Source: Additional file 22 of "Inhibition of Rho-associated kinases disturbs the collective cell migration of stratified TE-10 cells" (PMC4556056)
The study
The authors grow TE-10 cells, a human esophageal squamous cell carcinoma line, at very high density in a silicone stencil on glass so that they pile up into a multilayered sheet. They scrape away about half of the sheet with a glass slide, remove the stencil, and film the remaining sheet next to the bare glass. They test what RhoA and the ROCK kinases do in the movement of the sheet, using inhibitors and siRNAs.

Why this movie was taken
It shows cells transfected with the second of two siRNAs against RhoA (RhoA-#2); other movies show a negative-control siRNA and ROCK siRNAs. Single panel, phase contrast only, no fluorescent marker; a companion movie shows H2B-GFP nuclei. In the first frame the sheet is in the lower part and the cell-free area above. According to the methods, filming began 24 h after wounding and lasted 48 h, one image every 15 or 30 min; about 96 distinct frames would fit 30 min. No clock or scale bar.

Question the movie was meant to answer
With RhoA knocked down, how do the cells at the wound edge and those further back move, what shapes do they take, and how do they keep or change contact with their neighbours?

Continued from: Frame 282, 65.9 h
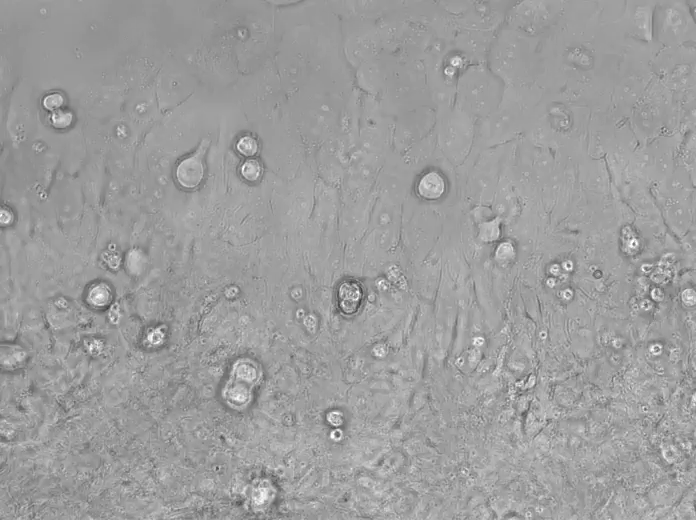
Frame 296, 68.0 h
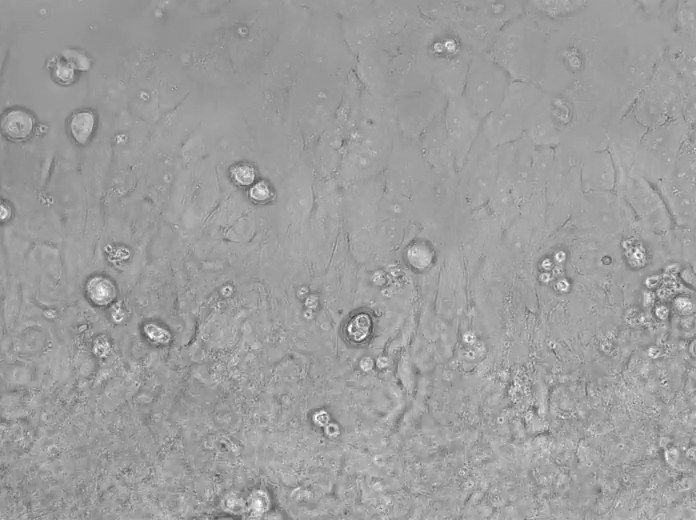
The frontal zone keeps dividing and respreading quickly, but not every daughter rejoins the sheet promptly. The left spindle was indeed entering mitosis: it is two bodies by 66.6 h while keeping its forward process, and has flattened by 66.9 h. Rounding was therefore incomplete without blocking cleavage. The rounded cell right of centre divides on the same schedule. The deep-left pair moves apart, still joined by a narrow neck at 66.6 h, then sinks into the sheet by 66.9 h; its abscission is unseen. Such fast furrowing still favours residual RhoA activity.

By contrast, the central front pair stays compact for over two hours, perhaps through slow re-adhesion or early death. In the left pair, only one thin, spread body accompanies a contracted, granular one, so one daughter may be failing.

Three more cells contract by 68.0 h, probably for mitosis. The long-round left cell remains uncleaved. The dead cell's compact remnant shifts rearward past the neighbouring granular cluster, suggesting that it sits loosely on the sheet or is moved by a cell carrying it.

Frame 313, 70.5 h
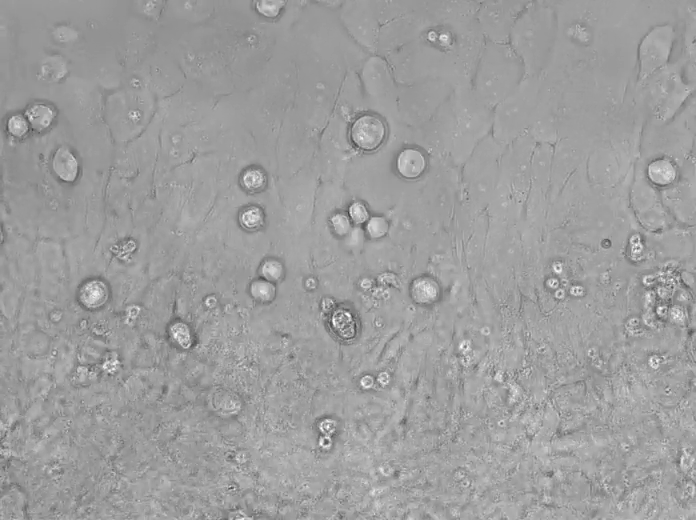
The frontal zone enters another wave of mitosis. Of the three cells contracted at 68.0 h, both on the left divide, one by 68.4 h and the other by 69.0 h, but the central sphere stays uncleaved while a neighbour rounds, splits and respreads beside it. A thin central cell is a sphere by 70.1 h and cleft by 70.5 h, so furrowing remains fast, probably with residual RhoA activity. Ahead of it, two touching cells become a cluster of four bodies by 70.5 h. They enter mitosis as separate cells, and four chromatin masses follow in the companion H2B-GFP movie, so two neighbours divide almost together. Two front cells and one on the right flank also give up their spread shape and round. The larger front sphere is abnormal: its chromatin forms a three-armed plate, so its spindle probably has three poles.

The granular left daughter was not failing, because it flattens by 70.1 h. The compact central front pair drifts apart by 70.1 h. Its chromosomes had separated, but its nuclei stay small and bright, so poor re-adhesion or early death remains possible. The long-round left cell is still uncleaved.

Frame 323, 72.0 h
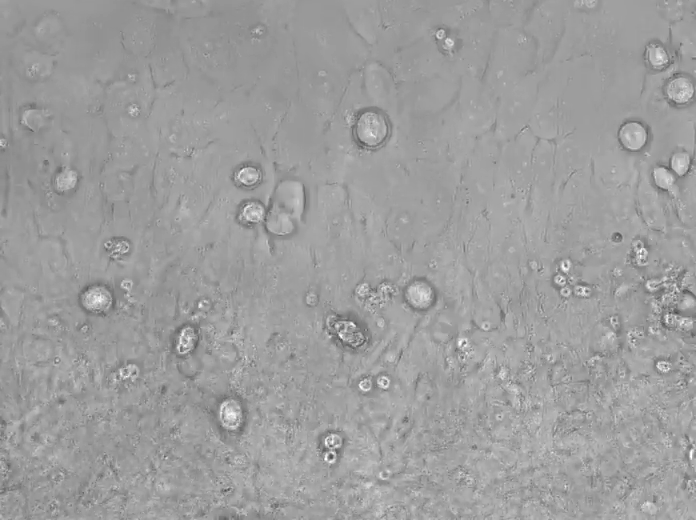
The sheet ends the movie still joined across its thin frontal zone, with mitosis continuing at the front and farther back. One of the two front spheres is a dumbbell by 71.0 h and has flattened by 71.6 h. Its larger neighbour stays round, holding the same three-armed plate in the companion H2B-GFP movie and about three times the chromatin signal of an ordinary mitotic cell, so it is probably polyploid and slow to leave metaphase. The four-body cluster and the pair behind it flatten by 71.0 h, so all probably re-adhered. A left cell rounds, is paired by 71.6 h and loses that shape by 72.0 h. On the right flank two thin cells round by 71.0 h, and a pair appears by 72.0 h where a sphere had been. Deep left, a granular cell rounds by 71.0 h.

The separated central front bodies still do not respread, nor do the long-round left cell and the central sphere cleave. Beside those front bodies, a cell becomes lobed by 72.0 h; its chromatin goes from one plate to two, so it is dividing before it has become a clear sphere.

Prompt furrowing favours residual RhoA activity in many cells, while the delays, deaths and odd spindles cannot be assigned to knockdown from one field.

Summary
TE-10 cells leave a stacked sheet by spreading onto glass while staying mechanically linked; typically, Rac-driven protrusion pulls the front and RhoA-driven actomyosin retracts rears and tensions junctions. At 24.0 h the sheet had a thin, uneven margin. By 48 h its front nuclei had advanced about eight nuclear lengths as joined streams, and the central front reached the edge of view by about 50 h. The thin zone widened while granular, stacked cells remained behind, so the sheet probably advanced partly by flattening.

Mitosis ran through this zone from the first hours and became prominent from about 39 h. Most dividing cells rounded, furrowed and respread within about two hours, probably with residual RhoA activity. Deeper cells divided too, for example at 42, 57–58 and 65–66 h. Some mitoses were abnormal: a few cells segregated or aligned chromosomes while still flat, several had three-armed or three-part chromatin, and others arrested. A front cell blebbed at 30.7 h; a left-side cell round since 44.4 h died at 62.3 h, and a large central cell round since 51.6 h fragmented by 63.8 h. Another never cleaved. The sheet was still joined at 72.0 h.

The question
The movie answers the descriptive question well. Edge cells move forward as broad, thin cells or spindles, and change between these shapes; the right-hand leader does so from 37.9 h. Followers elongate along the advance and keep close (46.5 h), while cells farther back shift less. I saw no clear leader escape. Contacts appear as thin strands, abutting borders and concave margins, and dividing cells round up and then usually rejoin (55.8 and 64.4 h). Phase contrast cannot distinguish junctions from retraction fibres. In the negative-control siRNA movie, the front is a shorter, denser fringe and its nuclei advance less than half as far over the same 24 h. That fits RhoA loss easing spreading and advance, but it is one field each, with unknown knockdown.

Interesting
1. Forward flow is concentrated near the front. At 36–48 h nuclei move forward fastest near the margin and are nearly still about ten nuclear lengths behind, whereas control nuclei at similar depth still creep forward. Remains agree: the early dying body and a later compact body rode forward, while clusters deeper in the sheet moved little. RhoA loss might weaken the pull passed back through junctions. Confidence is low to moderate, because stacked nuclei blur. Tracking sparse nuclei by layer, with traction microscopy, would test it.

2. Several cells probably carry extra DNA. The companion H2B-GFP movie shows binucleate or lobed front nuclei, Y-shaped plates at 45.5 and 70.1 h, a three-part separation at 59.3 h, and three- to fourfold chromatin signal in two large mitotic cells. Failed cytokinesis after RhoA loss could produce this; ROCK inhibition causes binucleation and multipolar spindles in BRCA2-deficient cells [PMC10185344]. Cancer cells can also be polyploid beforehand, so confidence in the cause is low. Counting binucleate and multipolar cells against control, with siRNA-resistant RhoA rescue, would separate these.

3. Mitosis is conspicuous in the thin zone. Spreading or lower crowding might release cells into the cycle, but stacking hides deeper divisions. Confidence is moderate. EdU and phospho-histone H3, mapped by depth in confocal stacks and compared with control siRNA, would test it.

